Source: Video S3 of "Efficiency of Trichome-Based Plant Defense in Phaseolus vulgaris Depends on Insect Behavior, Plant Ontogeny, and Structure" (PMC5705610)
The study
The authors release adult leafminer flies (Liriomyza trifolii) on kidney bean plants (Phaseolus vulgaris), whose surface carries non-glandular hairs (trichomes) that can be straight or hooked, and study how flies become caught on them.

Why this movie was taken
To view caught body parts closely, since mouthparts and ovipositors were at too difficult an angle for electron microscopy. A piece of leaf with a live, already caught fly was taped to a slide and filmed by optical microscopy in transmitted light. No stain or fluorescent marker is described; the leaf appears green and the fly dark. Flies may struggle and were occasionally adjusted with micro-forceps. On-screen titles name the part shown: "Mouthpart" in the first frame, "Ovipositor" in the last. Red arrows point to the trapping trichome. A clock in ms is printed at lower left; it probably does not run continuously between the parts. The scale bar reads only "100 pixel"; no physical scale is given.

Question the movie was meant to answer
Where and how do trichomes contact and hold each body part?

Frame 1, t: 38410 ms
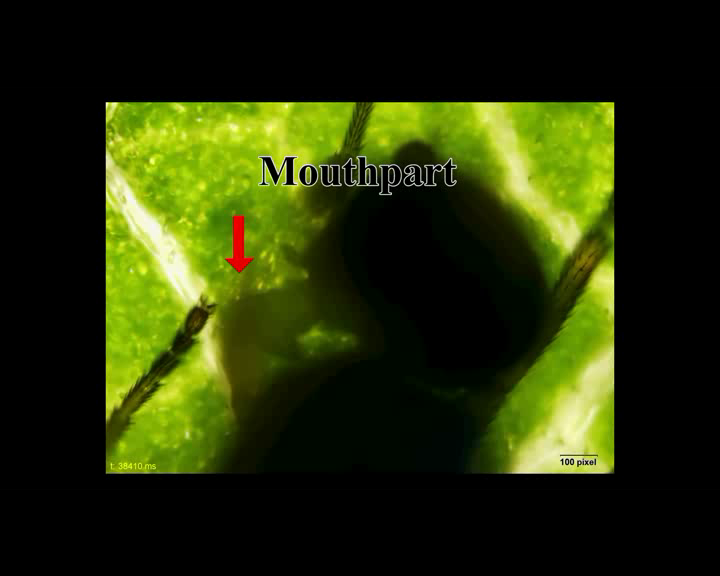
A leafminer fly is pressed close to a bean leaf that it would normally use for food and for rearing its young. Female *Liriomyza* pierce the leaf with the ovipositor, then turn and lap sap from the wound with the proboscis, or leave an egg whose larva will mine the mesophyll. Both organs therefore have to be brought down among the trichomes, outgrowths of the epidermis. Non-glandular hairs release no glue, so any hold must be mechanical; in other work, hooked bean hairs snag and pierce insect feet. The movie asks whether mouthparts and ovipositor are caught in the same way, and where.

The fly is already caught, according to the study. Its head and body are too thick to transmit light, whereas a thinner, translucent part, probably the extended proboscis, reaches from this mass toward the leaf beneath the arrow. The bristly legs are splayed around the body, and one foot, its terminal claws visible, lies over a pale leaf vein. The trapping trichome itself is not resolved at the arrow, probably because it is out of focus, so this frame cannot tell hooking from piercing or simple contact. Nor can one frame show whether the fly is pulling against the hold.

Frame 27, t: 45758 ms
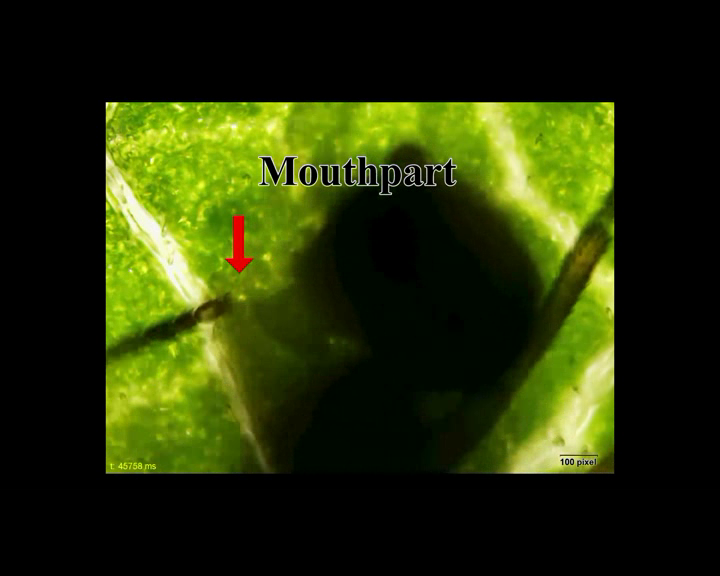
The fly is alive and struggling, but over about 7 s it gains no lasting ground. By t = 43086 ms its head has shifted sharply away from the pale vein. The translucent, probable mouthpart comes clear of the vein, and the gap between it and the body opens wide. By 45758 ms head and mouthpart have returned and the gap has nearly closed. The leaf stays still, so the fly moved itself, probably by pushing and pulling with its legs.

The nearby leg swings about its foot, whose claws stay close to the vein, so the foot is probably gripping there or is itself snagged. A second, bent leg sweeps across the arrowed site at about 39.7 and 42.4 s, so the dim band that runs back toward the body and often overlaps the mouthpart is probably this leg out of focus. The fly may be seeking purchase with it or pushing at the trapped organ.

The mouthpart's end stays near the arrow while the head travels much farther, which would fit a tether, but a fly changing stance with its proboscis extended would look similar, and no trichome is resolved.

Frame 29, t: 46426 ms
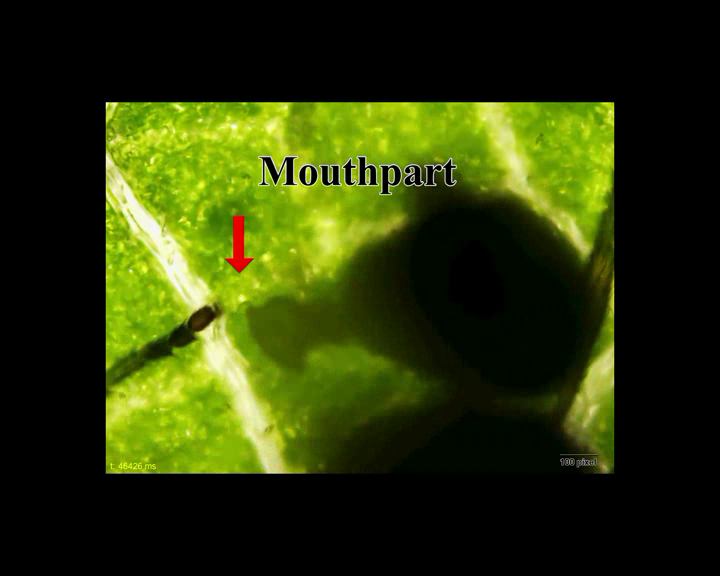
The fly pulls its head away from the arrowed site, but the end of its mouthpart stays behind, the best sign so far that the proboscis is held near its tip. In 0.67 s the rounded head swings well clear of the foot, mostly in the second half. The mouthpart's far end barely moves, so the organ is drawn out into a taper from the head, a narrower middle and a broad end, probably the labellum, the soft lobes that sponge up sap. A gap also opens between head and body, so the neck is probably being extended or bent as the fly heaves back.

A fly extending its proboscis by its own muscles and blood pressure while withdrawing its head could look similar, and the trichome's grip is still unresolved. The foot shifts only slightly, keeping its claws at the vein.

The sweeping leg has now cleared the vein, so this outline, broad end included, belongs to the proboscis alone.

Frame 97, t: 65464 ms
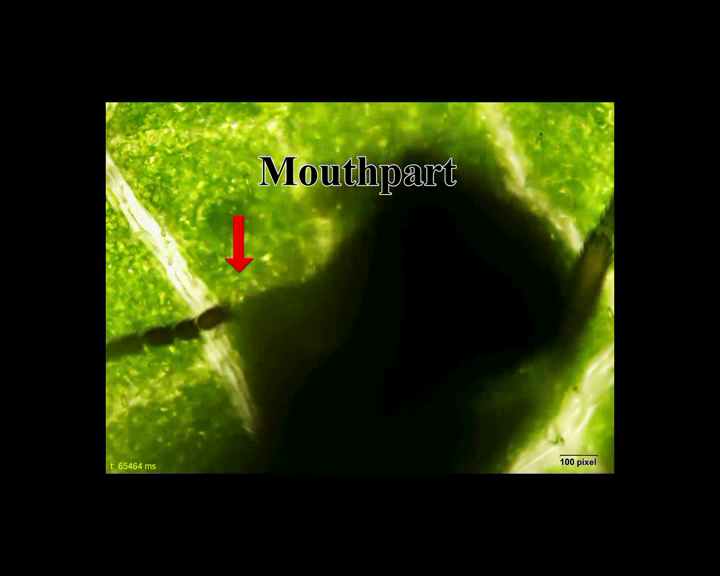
Another 19 s of struggle does not free the fly, which makes a hold near the proboscis tip more likely. After the big heave its head and body settle forward by about 49 s, then heave back again at about 50.8 s and 54.8 s. By 58.8 s the body has surged over the vein, closing the gap beneath the mouthpart. It draws back once more at about 62.1 s, re-exposing the proboscis, and is pressing forward again by 63.1 s. Wherever the proboscis end can be seen, it has stayed near the arrow while the head moved much farther. A tether would slacken with each advance and tighten with each retreat, so the fly probably spends effort without disengaging.

The nearby leg swings through a wide arc about its foot. The opened claws also shift from one side of the vein to the other, so a fixed snag is now less likely than a slipping or renewed grip, probably for leverage. No trichome is resolved at the proboscis, leaving hooking and piercing indistinguishable.

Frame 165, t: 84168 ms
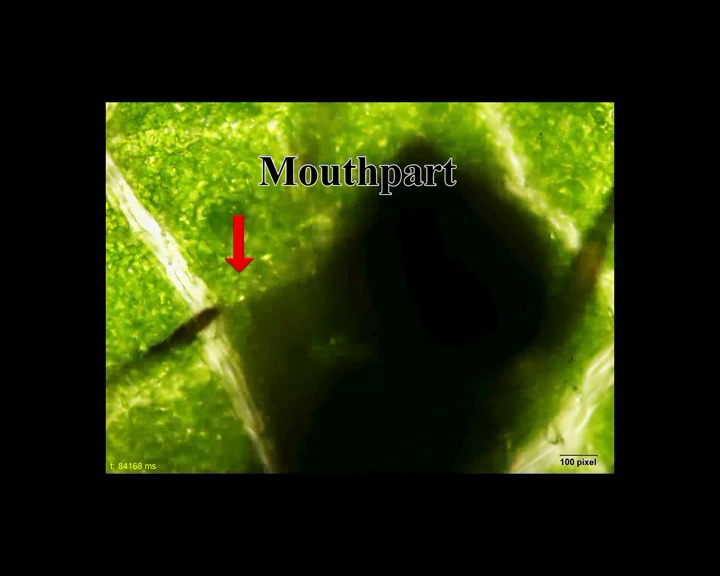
The fly keeps working against the hold for another 19 s without freeing itself, now in brief heaves a few seconds apart. Its head and body jerk back and return at about 73.4, 77.5 and 81.2 s, and by 84.2 s another retreat has begun and uncovered more of the vein. The first two heaves are nearly as large as most of the earlier ones and the third is weaker. Between them the fly holds its body forward over the vein, so it is probably pausing between pulls.

Each heave reopens the gap beneath the mouthpart, and the translucent outline still reaches to the same place beside the arrow. This again fits a distal tether, though a fly merely keeping its proboscis extended could look similar. At 73.4 and 77.5 s the broad end partly overlaps the out-of-focus leg, so its shape is not safely the labellum here.

The nearby foot, its beaded tarsal segments lying across the vein, tilts briefly as the fly shifts at about 69.5 s and again by 84.2 s, but otherwise stays put, so it is probably bracing the fly. A fixed snag and a renewed grip both remain possible. The trapping hair is still unresolved.

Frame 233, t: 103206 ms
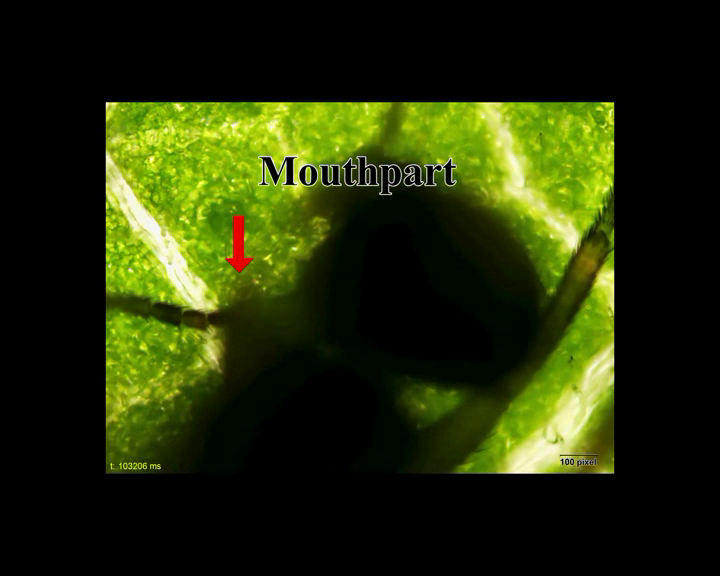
The fly keeps heaving and still does not free its mouthpart. It jerks its head and body back at about 84.5, 88.5 and 91.7 s, returning within a second each time, and holds nearly still for only two or three seconds in between. The first two heaves match most earlier ones in size, so they give no sign of exhaustion yet. At about 95 s the bent leg sweeps across the arrowed site, the head changes its angle, and the foot on the vein reaches farther toward the proboscis. The gap between proboscis and body then opens gradually, widest at about 100.5 s. By 103.2 s head and body have come forward again, nearly closing that gap, while another lies between them farther back, so the fly is probably flexing its neck as well as shifting its stance. Through all of it the proboscis still reaches toward the arrowed site, as a distal tether would require, although its tip is often obscured.

The leg pivots through a wide angle while the tarsal segments slide across the vein, which fits an adjustable brace better than a rigid snag. The foot's end now overlaps the proboscis, hiding its claws, and no trichome is resolved there.

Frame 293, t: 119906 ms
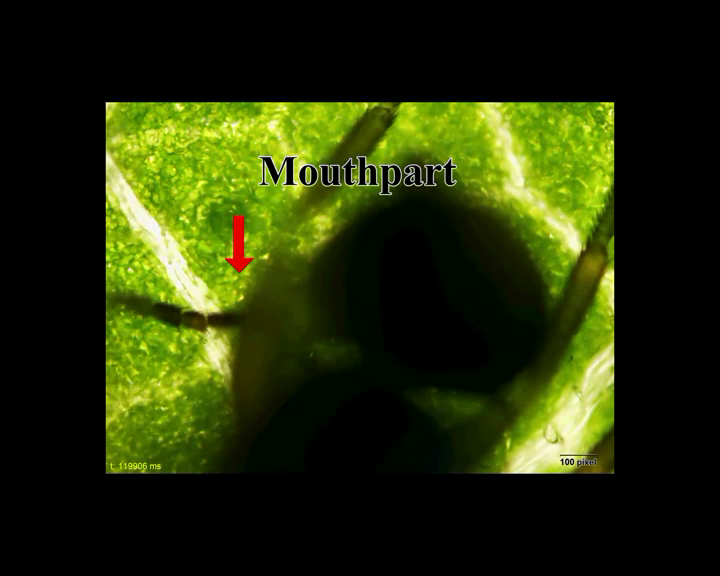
The fly again works a bent leg back and forth across its trapped mouthpart, and after another 17 s it is still not free. At about 108.9 s this leg is clear: one thick segment rises from the body to a joint near the arrowed site, and a bristly segment runs from there past the head. It crosses again at 111.2 s. By 111.9 s it has swung aside, exposing the proboscis as a blunt taper that ends just beside the nearby foot. By 114.9 s the leg again covers the site. It is probably seeking purchase to push off, though it could be rubbing at the mouthpart.

The head now travels less than in the earlier heaves, so effort may have passed from whole-body pulling to the legs, or the fly may be tiring. The uncovered proboscis still points to the same place, as a tether would require, but it looks short and not obviously stretched.

The tarsal segments remain across the vein, tilting briefly as the leg swings, which fits continued bracing. No trapping hair is resolved.

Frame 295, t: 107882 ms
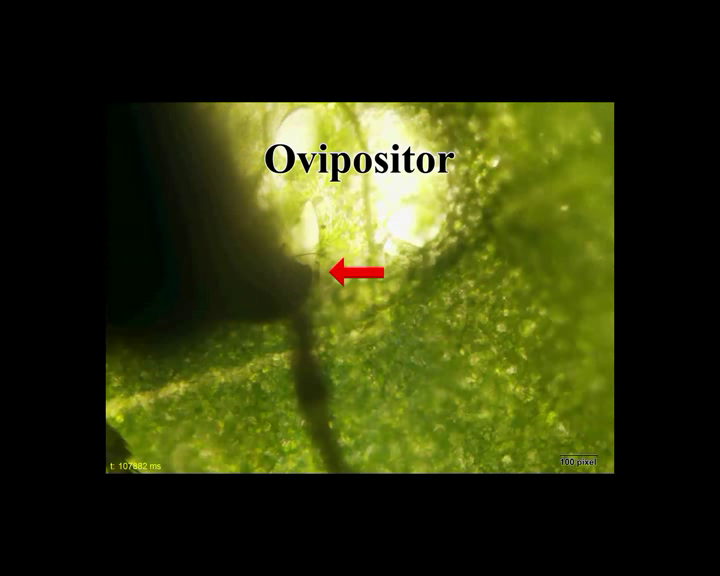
The movie turns to a fly's rear end, held among the leaf hairs in a separate recording whose clock has gone back. It therefore does not show whether the mouthpart ever came free, or whether this is the same fly. The ovipositor title makes this one a female.

Her thick abdomen blocks the light and narrows to a blunt end at the arrow, probably the oviscape, the hard tube that in agromyzid flies sheathes the retractable piercing ovipositor. Lowering this tip to puncture the epidermis would bring it within reach of trichomes. Two fine structures lie there. A faint upright rod stands against the very end of the tip, just where the arrow points, and is the likelier trapping hair. A thin line arches from her upper flank over the tip and is probably one of her own bristles. Neither is sharp enough to tell hooking from piercing. The jointed strand below is probably a leg.

Over the 0.33 s shown here the abdomen hardly moves, which cannot separate a firm hold from a resting fly.

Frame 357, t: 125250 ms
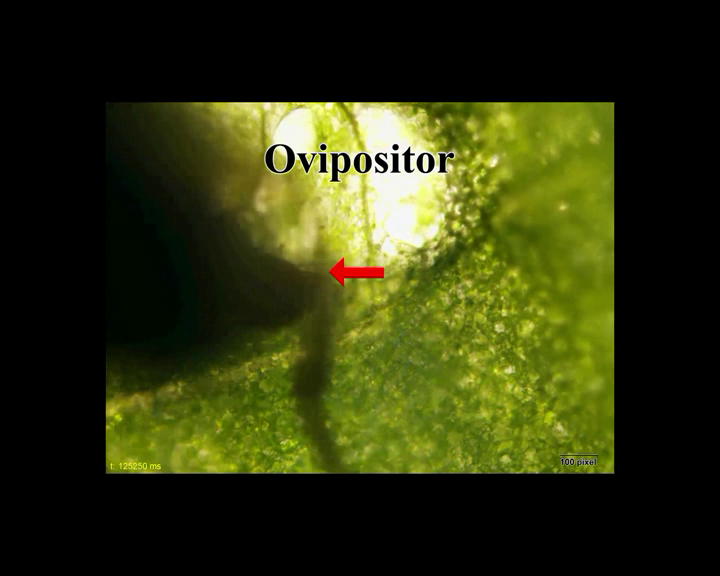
The female tugs at her rear end, and the upright rod at its tip bends after her, the first sign of a real tether. She makes a small pull at about 109 s, lies still from about 111 to 116 s, then at 116.9-118.2 s draws the tip back from the arrow. The rod leans toward her and a dark link keeps it joined to the tip, while the leaf cells beside it stay in place. When she eases back the rod stands upright again. A flexible leaf hair attached to the tip would do this.

The leg below straightens and bends with these pulls, and its far end fades at about 122.6 s, so she is probably lifting and replacing it. What is probably another foot at the far edge of the leaf leaves by 118.6 s and returns at about 123.2 s.

By 125.3 s the nearby leg is blurred across the tip and the abdomen has pivoted: its upper flank has pulled away from the bright patch, its lower flank covers more of the vein, and its tip stays beside the arrow. The leg is probably pushing for leverage. Hooking and piercing remain indistinguishable.

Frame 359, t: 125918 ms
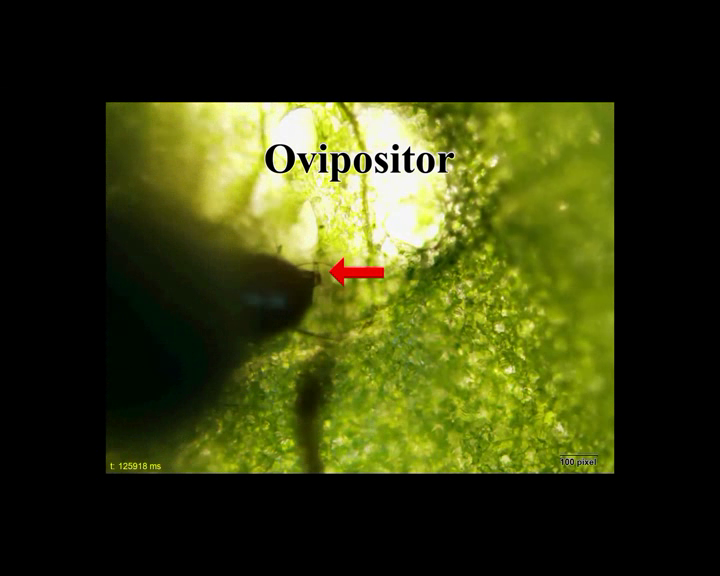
The female keeps swinging her abdomen the same way, and its tip acts as the pivot, a clear sign that she is held at her rear end. Within 0.67 s her upper flank drops farther from the bright patch and her lower flank covers more of the vein. During the second half the tip is in clear view and barely moves while the body behind it is still turning. The leg draws back from across the tip, so it is probably being repositioned for another push.

The tip looks squared off, and the upright rod ends in a short dark stub pressed against it beside the arrow, probably the point of contact. The fine strand arching over the stub has dropped together with her upper flank, and a similar strand leaves her lower edge, so both are probably her own bristles rather than hairs of the leaf. The rod is therefore the likelier trapping hair, but neither hooking nor piercing is shown.

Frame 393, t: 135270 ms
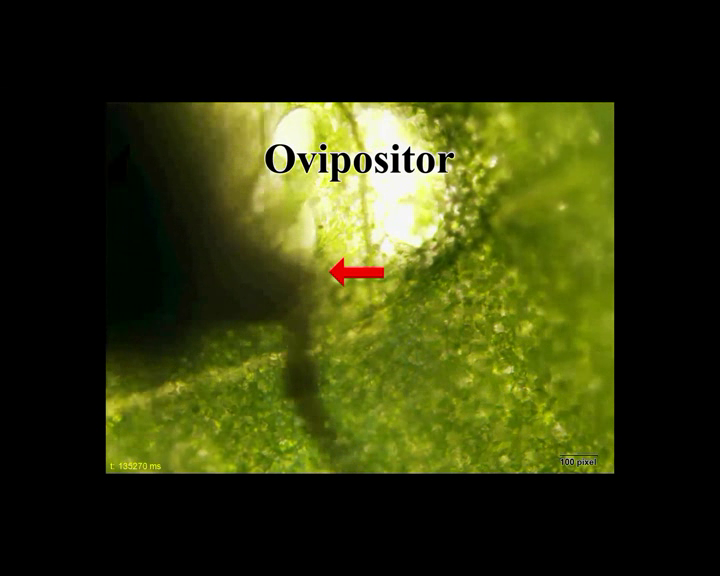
The female reverses her swing and struggles on without getting clear, and her tip shows that the hold has play. By 127.6 s her abdomen has swung back, uncovering the vein, with the tip still beside the arrow. At about 130.6 s the tip itself draws back a short way while the leaf stays still, and a dark stalk spans the gap between it and the upright rod. The rod leans toward her at the same moment, and by about 132 s tip and rod are both back in place. A flexible hair that stays attached, bends and springs back would do this. She could be supplying the pull with her legs or by shortening her telescoping abdomen.

From 132.3 s the tip blurs while the leaf stays sharp, so she has probably changed its height above the leaf, perhaps by lifting. By 135.3 s her lower flank has cleared more of the vein and the nearby leg is bent, probably as a prop. The rod still shows faintly beside the tip until the end of the interval, when the leg and blur hide it. Whether the stalk is a hook, a pierced hair or part of her ovipositor is not resolved.

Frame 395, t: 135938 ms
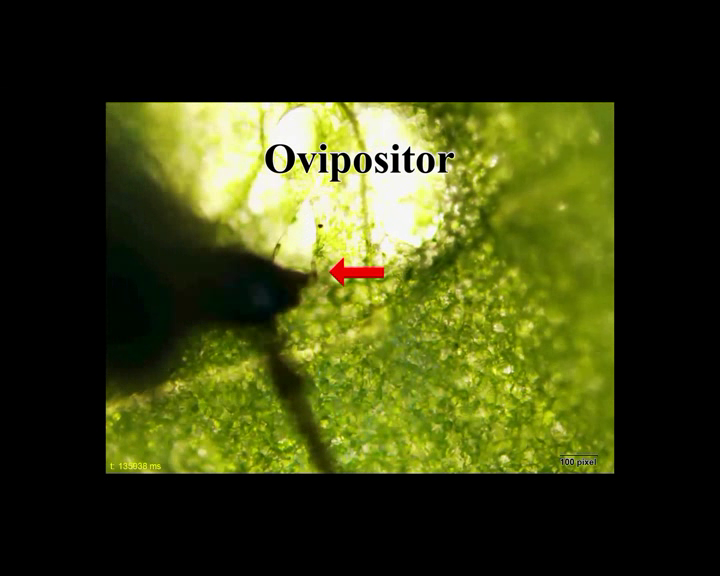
The female swings her abdomen back toward the vein, and its tip comes into focus at the arrow, where it was about 10 s ago. A hold that allows play but keeps drawing her back to one place explains this better than a completed escape. Most of the change comes in the first 0.33 s: her upper flank drops from the bright patch and the leg's near part draws back from the tip. The flank then falls farther and her lower side covers more of the vein, while the tip hardly moves. The leg, now straighter, is probably still a prop. The tip sharpens more than the leaf does, so she has probably lowered it again.

The rear end is a blunt cone with a short point, perhaps the exposed ovipositor or the link to the hair. The upright rod that bent with her earlier pulls meets this point, which supports it as the trapping hair. A second short rod on her upper flank continues as a thin thread and could be another hair or a bristle. The contact looks distal, but no hook or puncture is resolved.

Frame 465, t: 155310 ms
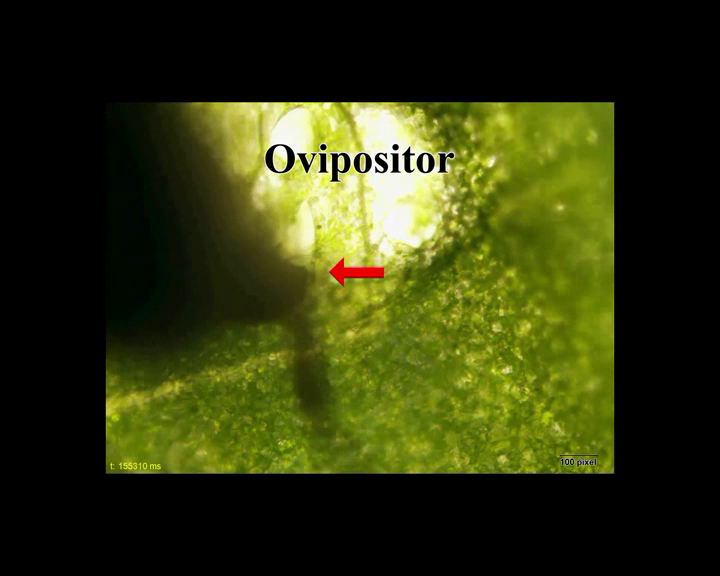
The female swings her abdomen back across the bright patch and then struggles twice more without getting clear, her tip still beside the arrow. The first swing is over by about 137.6 s: her upper flank rises while her lower flank uncovers the vein. After some quiet she drops the flank toward the vein at about 143 s and returns, drops it again at about 148.6 s, then swings strongly outward. At 150.0 s her tip draws back and the upright rod at it leans toward her; by 150.6 s both have returned, and she is quiet until about 154.6 s. The tip blurs and sharpens with these moves, so she is probably raising and lowering it within the slack of the hold. By 155.3 s the far part of her leg has faded from view, probably because she is lifting or repositioning it.

The short rod on her flank stays in nearly the same place while her body rises around it, so it is more likely a leaf hair. The upright rod keeps its place except when she pulls, as a bending hair would. The fine strand arching over the tip moves with her body and is probably a bristle. Neither hooking nor piercing is resolved.

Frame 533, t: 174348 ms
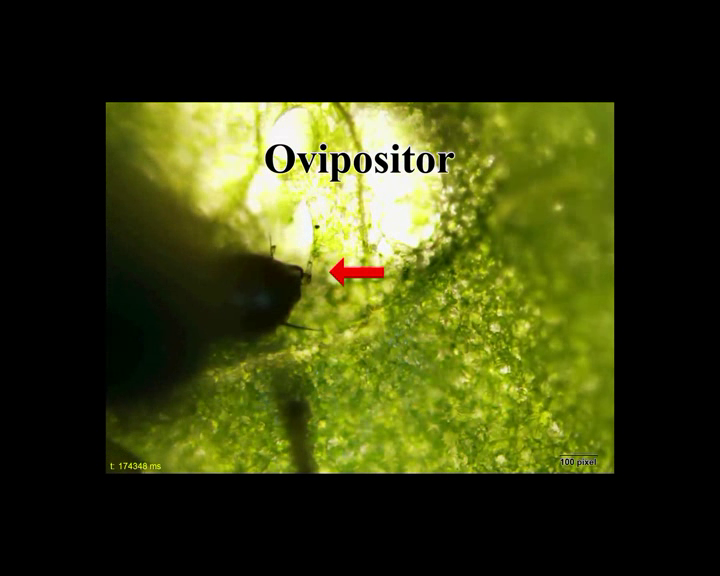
The female reverses her swing after several hard pulls and gives the clearest view yet of her tip, still beside the arrow and apparently held by a leaf hair. At about 161.0 s the tip draws back, and the translucent upright rod leans after it, still joined by a dark link. Both are back within about a second. She presses outward at about 165 s, nearly hiding the tip behind the leg, and eases back by 168 s. At 169.3 s she swings sharply toward the vein, partly returns by 171.3 s with her tip again drawn back and the rod leaning, and reaches another leg across the far side, probably seeking purchase. From 172 s she swings farther than before, covering more of the vein. By 174.3 s her rear end is sharp, probably because it is at a different height.

The rod now stands tilted at the tip, joined to a dark curve that bends over the upper corner of her rear end. This fits a trichome shaft and hook. A similar dark rim with a paler stripe beneath it showed on the tip at 169.3 s, however, so the curve could be the edge of her own oviscape. No puncture shows, but a surface view could miss one. The rod above her flank reappears near its old place, as a leaf hair would; the strand leaving her lower edge is probably her own bristle.

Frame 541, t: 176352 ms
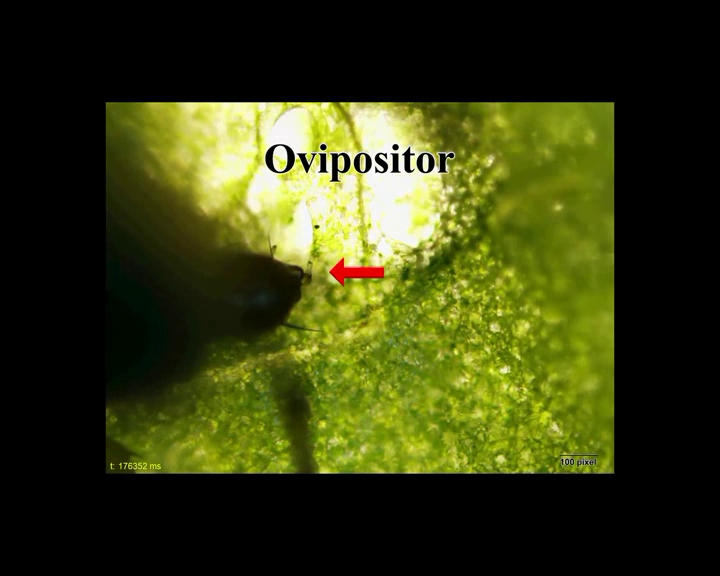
The female eases her abdomen slowly back toward the bright patch while her tip stays put, so the bulk of her body still has freedom to turn but the rear end does not follow. Over 2 s her upper flank creeps outward and her lower flank uncovers a little more leaf, with no sudden heave. She is probably relaxing after the last swing or pressing gently against the hold. The leg below barely moves, as a prop would.

The translucent rod and dark curve keep the same relation to the corner of her rear end throughout, which fits a hook lodged over the tip. So small a movement tests the hold only weakly, and a part of her own ovipositor would also stay in place. Still no puncture is visible.

The thread above her flank leans slightly away from the tip while the stouter rod stays still. The two may be separate structures, the thread perhaps a fine hair or bristle brushed by her body.

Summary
A bean leaf can hold a leafminer with epidermal hairs alone, because the female must lower both proboscis and ovipositor among them to feed or lay eggs. Non-glandular hairs release no glue, so any hold is mechanical. In the first recording (38.4–119.9 s), the fly heaves its head and body back every few seconds, most strongly at 46.4 s and repeatedly up to about 92 s, while its mouthpart still reaches toward one site. Later heaves are weaker. A foot probably braces on a vein, and a bent leg sweeps across the mouthpart from early on and clearly at 108.9 and 111.2 s. The fly is never seen to get free.

In the second recording (107.9–176.4 s), a female alternates quiet spells of a few seconds with pulls and swings of her abdomen about its tip. An upright rod at the tip, probably the trapping hair, leans toward her when the tip draws back (about 117–118, 130.6, 150.0, 161.0 and 171 s) and recovers when she eases. By 174.3–176.4 s this rod and a dark curve lie at the corner of her rear end, which stays beside the arrow.

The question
The movie answers partly. For the mouthpart, it suggests a hold near the tip of the proboscis: head and body move several times farther than the arrowed end (45.8–46.4 s and later heaves). The hair is never resolved, the leg often hides the site, and muscular extension could look similar, so how it holds is not shown.

For the ovipositor, contact is at the extreme rear, probably on the oviscape or exposed tip. The rod bends with her pulls while nearby leaf cells stay still, the best evidence that a hair really tethers her. A hook over the corner of the tip is probable at 174.3–176.4 s, but the dark curve could be the rim of her own oviscape. The fine strand arching over the tip moves with her body and is probably a bristle. Piercing is neither shown nor excluded. In other work, hook-shaped bean hairs were seen holding the legs, proboscis and ovipositor of *L. trifolii* (PMC12976177).

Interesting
First, the hair bends. In the stronger pulls the end at her tip shifts by about a quarter to a third of the rod's visible length and comes back, so a compliant hair may absorb pulls that would break a stiff one. I am fairly sure of the movement, less of what it does for the plant. Side-view, high-speed filming and force tests on single hairs would test it.

Second, struggle comes as short heaves, in the first fly often three to five seconds apart between about 43 and 95 s, separated by brief stillness. Later heaves move the head less. This could be pacing, fatigue or a response to handling. Long recordings of caught flies, tethered flies without hairs and free flies, with forceps contacts logged, would separate these.

Third, legs seem to brace on a vein and sweep the trapped mouthpart. Bracing may help escape, but sweeping could expose the legs to more hairs; in other work many trapped *L. trifolii* were held by legs and proboscis or legs and ovipositor together (PMC12976177). I am fairly sure of the sweeping, less of its purpose. Compare escape and secondary catching on leaves with hooks intact or shaved, after immobilising single legs.

